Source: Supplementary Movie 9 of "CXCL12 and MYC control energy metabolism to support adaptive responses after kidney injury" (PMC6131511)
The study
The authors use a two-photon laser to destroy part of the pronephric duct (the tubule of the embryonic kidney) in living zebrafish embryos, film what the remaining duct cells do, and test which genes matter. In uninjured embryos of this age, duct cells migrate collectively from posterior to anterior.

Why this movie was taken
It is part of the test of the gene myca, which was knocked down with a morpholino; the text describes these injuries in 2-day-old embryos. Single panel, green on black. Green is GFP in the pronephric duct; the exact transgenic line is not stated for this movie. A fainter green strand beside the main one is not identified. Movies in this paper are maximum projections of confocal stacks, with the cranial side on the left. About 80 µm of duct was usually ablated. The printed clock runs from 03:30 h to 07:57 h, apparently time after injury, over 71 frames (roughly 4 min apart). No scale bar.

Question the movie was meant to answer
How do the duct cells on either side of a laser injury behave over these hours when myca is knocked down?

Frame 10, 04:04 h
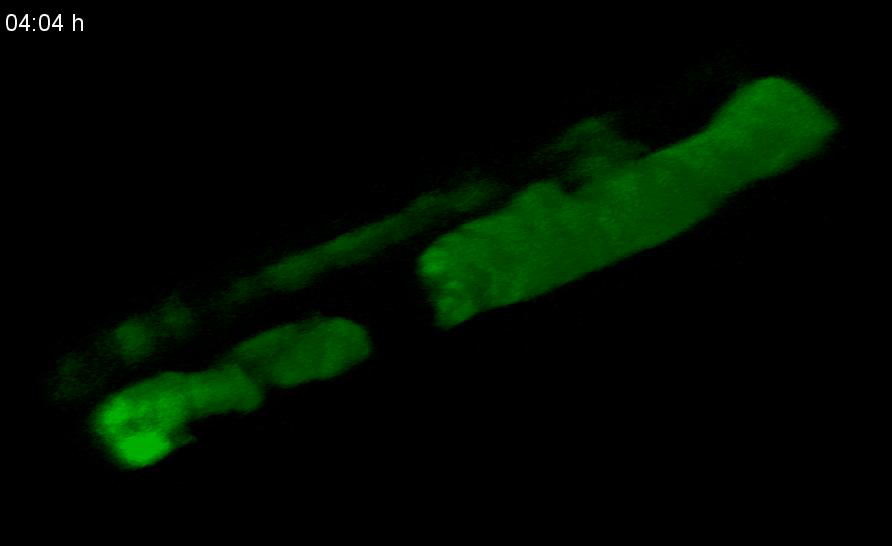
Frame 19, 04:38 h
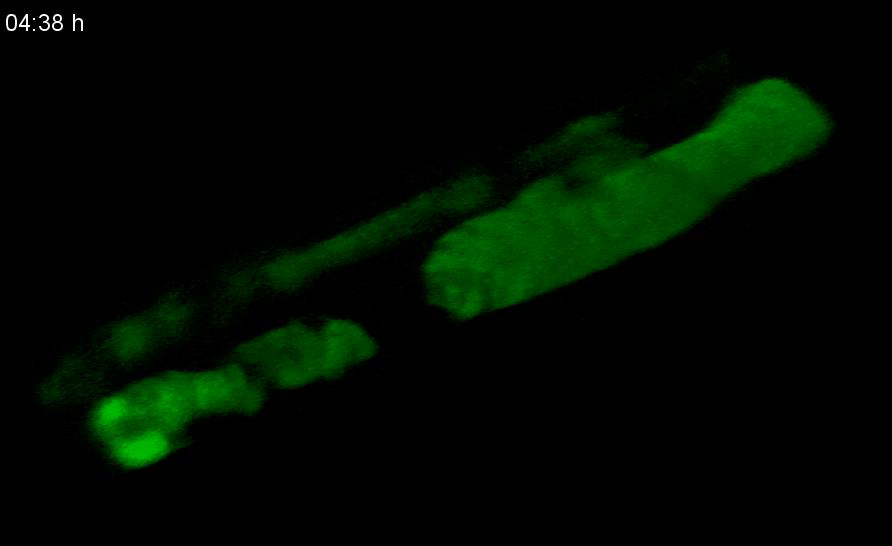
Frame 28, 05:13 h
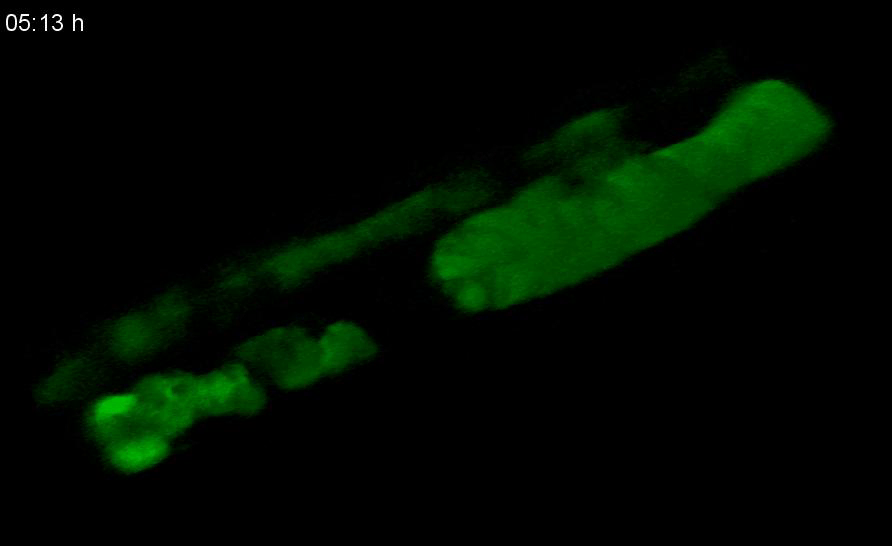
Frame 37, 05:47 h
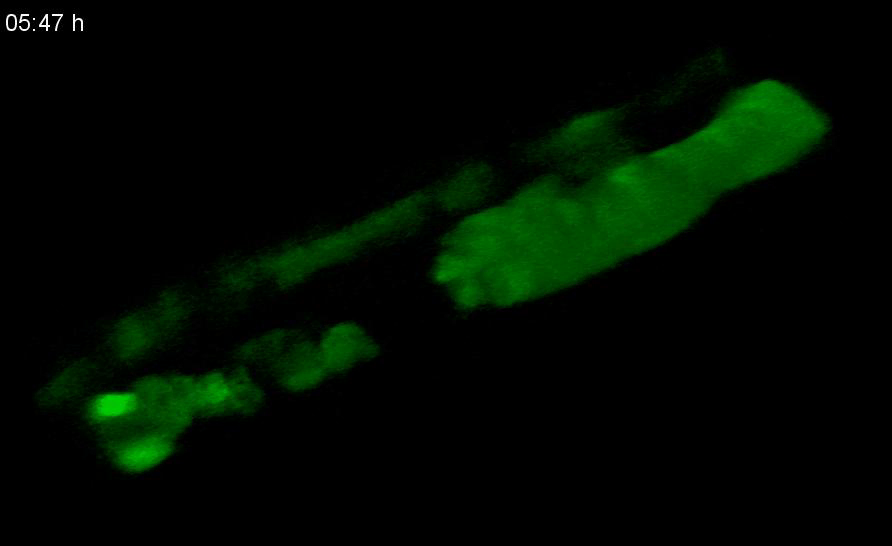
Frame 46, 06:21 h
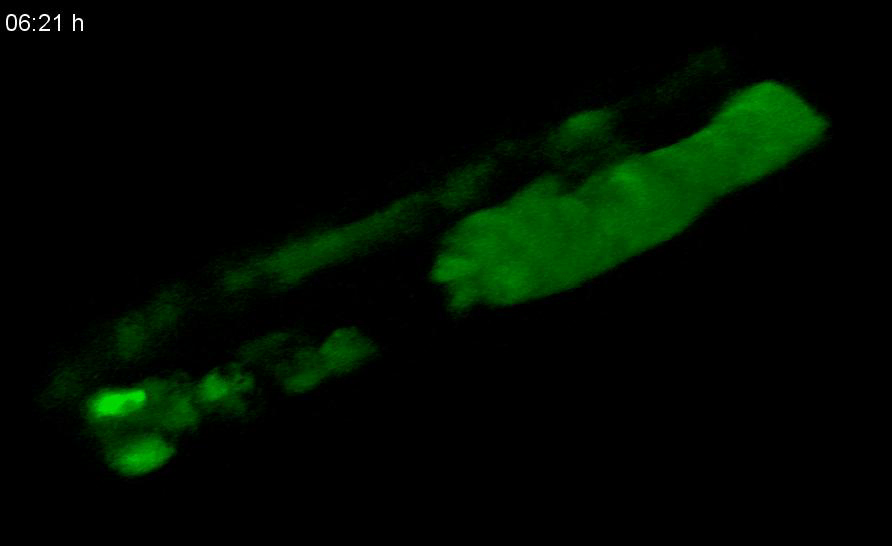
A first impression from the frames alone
A transverse bright band marks, well before the loss, where cells that keep GFP meet cells that will lose it. Seen in the frames: a faint transverse band appears near the wound end by about 03:52 to 04:08, sharpens by 04:23 to 04:31, and becomes the cranial border of the bright wound-end lobe. The notch opens directly behind it, and the cells cranial to it fade first. The cells closest to the laser site therefore outlast cells farther away, the opposite of damage that simply spreads from the cut. Inference: a ring of contracting cells at the stump end may pull on and tear the weaker cells behind, or the band may be a boundary between survivors and already injured cells. Note 2 mentioned contraction, but not the early boundary or the reversed order of loss.

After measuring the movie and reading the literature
Injured kidney tube's tip outlasts tissue behind it
In one zebrafish embryo with the gene myca knocked down, the tip of the cut kidney tube rounded up and kept its glow about an hour and a half longer than most of the piece just behind it, but the bright band at the tip's edge did not cleanly divide lasting from fading tissue, and a bright tip edge also appears in ducts that repair normally.

What is missing comes first. No optical sections, myosin or death marker exist for this embryo, and no control was filmed over the same hours in the same reporter. The one test I could run, looking for a similar bright band in repairing ducts, went against the band being special.

After a laser cut, cells at the cranial end of a zebrafish kidney duct normally turn back and close the gap. In this myca-depleted embryo they do not, and the cranial piece slowly breaks up. The first reader proposed that a bright band near its wound end marks, early, which cells keep GFP.

The band exists. It is already 1.16 times its cranial flank in the first frame and rises to 1.31 by 04:31. A notch opens beside it at nearly the same time, and it merges into a rounded tip. Within the fragment the upper middle halves by 05:39, the strip behind the band by about 06:06 and the tip by about 07:26. The first and last are robust to moving the regions. Global bleaching and drift do not explain this. So in this one embryo fading did not simply spread from the cut.

The claim that the band divides survivors from losers fails. The lower margin directly behind it keeps 62%, the tip only 34%, and two knots farther cranial keep 98% and 79%. A width-wide profile shows only a weak rise of tip over tissue behind. The surviving caudal stump has a weaker ridge too.

Movie 8, the other myca embryo, forms a band, notch and brightening tip between about two and four hours, but the tissue behind only dims slightly. It was filmed earlier after injury, so later loss is not excluded. In repairing Movies 1 and 6 a bright ridge also forms near the cranial wound end, in front of a dilated lumen. Those measures are rough because the stumps move, but they bar me from tying the band to myca or to coming loss.

I infer a closing, rounding stump end, with late fading of tissue behind as a separate event. A tearing contractile ring I hold at about 10%: the paper finds active myosin at stump ends at one day but not two, and loss is not centred on the band.

The paper prints the break-up and the notched tip but describes only stationary cells and failed patency. Its myca mutant figure gives repair percentages only. Searches found no tip-last loss; upstream dilatation and spreading tubule injury in mouse are known.

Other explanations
(a) Actomyosin ring tears the cells behind, about 10%. For: active myosin and transverse actin at stump ends after 1-day injuries (Fig. 1d-f). Against: no activated myosin at 2 days there; upper middle fades before the strip adjoining the band and the adjoining lower margin persists; Movie 8 has the band without loss. Untested: myosin in myca morphants.
(b) Border between survivors and sublethally laser-injured cells, about 15%. For: patchy fading. Against: dose should be highest at the cut, yet the tip lasts longer; band does not divide the full width. 
(c) Closed lumen: the band is the end wall and the dim zone behind is thin-walled dilated tubule, about 10%. For: controls look like this. Against: the Movie 9 fragment shrinks and breaks up. 
(d) Overlapping cell layers only, about 15%. For: weak ridge in frame 1 and in the surviving caudal stump. Against: it sharpens with rounding. 
(e) Drift or global bleaching: excluded as main cause; local change of depth is not.

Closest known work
Nearest: PMC6131511 (source, opened): the same embryo breaking up is printed in Supp. Fig. 9b without comment; purse-string ends described at 1 day. New: only the order of fading, in one embryo. PMC4092191 (opened by keyword): same kind of tubule injury, debris plugs and obstructive dilatation upstream, migration not purse string; no tip-last loss in passages read. It makes a bright end wall ordinary. PMC10362041 (opened by keyword): mouse, necrosis spreads injury to distant downstream tubule over days through casts; different organ, timescale and mechanism. PMC9322613, PMC9455417 (opened by keyword): same injury model, migration defects. PMC3994776, PMC4309897, PMC5665469 (abstracts only): actomyosin rings at wound edges or in extrusion.

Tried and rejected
First axis clipped the upper fragment, re-centred (12). Fixed Movie 8 tip ROI mixed advance with brightness (32), replaced (36). Broad caudal ridge search gave 1.36-1.41 but could include dark edge pixels (26); stricter version used (32). Strand registration contaminated by shape change (12). Misplaced knot and neck ROIs (20) redone (26). My first draft said the cap was absent from repairing ducts by eye; the measurement (41) does not support using the band that way, so the claim was dropped. The ridge measure on controls is rough: stumps move off a fixed axis and Movie 6 leaves it after about frame 8; Movie 1 is a different reporter. Movies 3, 4, 5, 7 and 10 not opened.

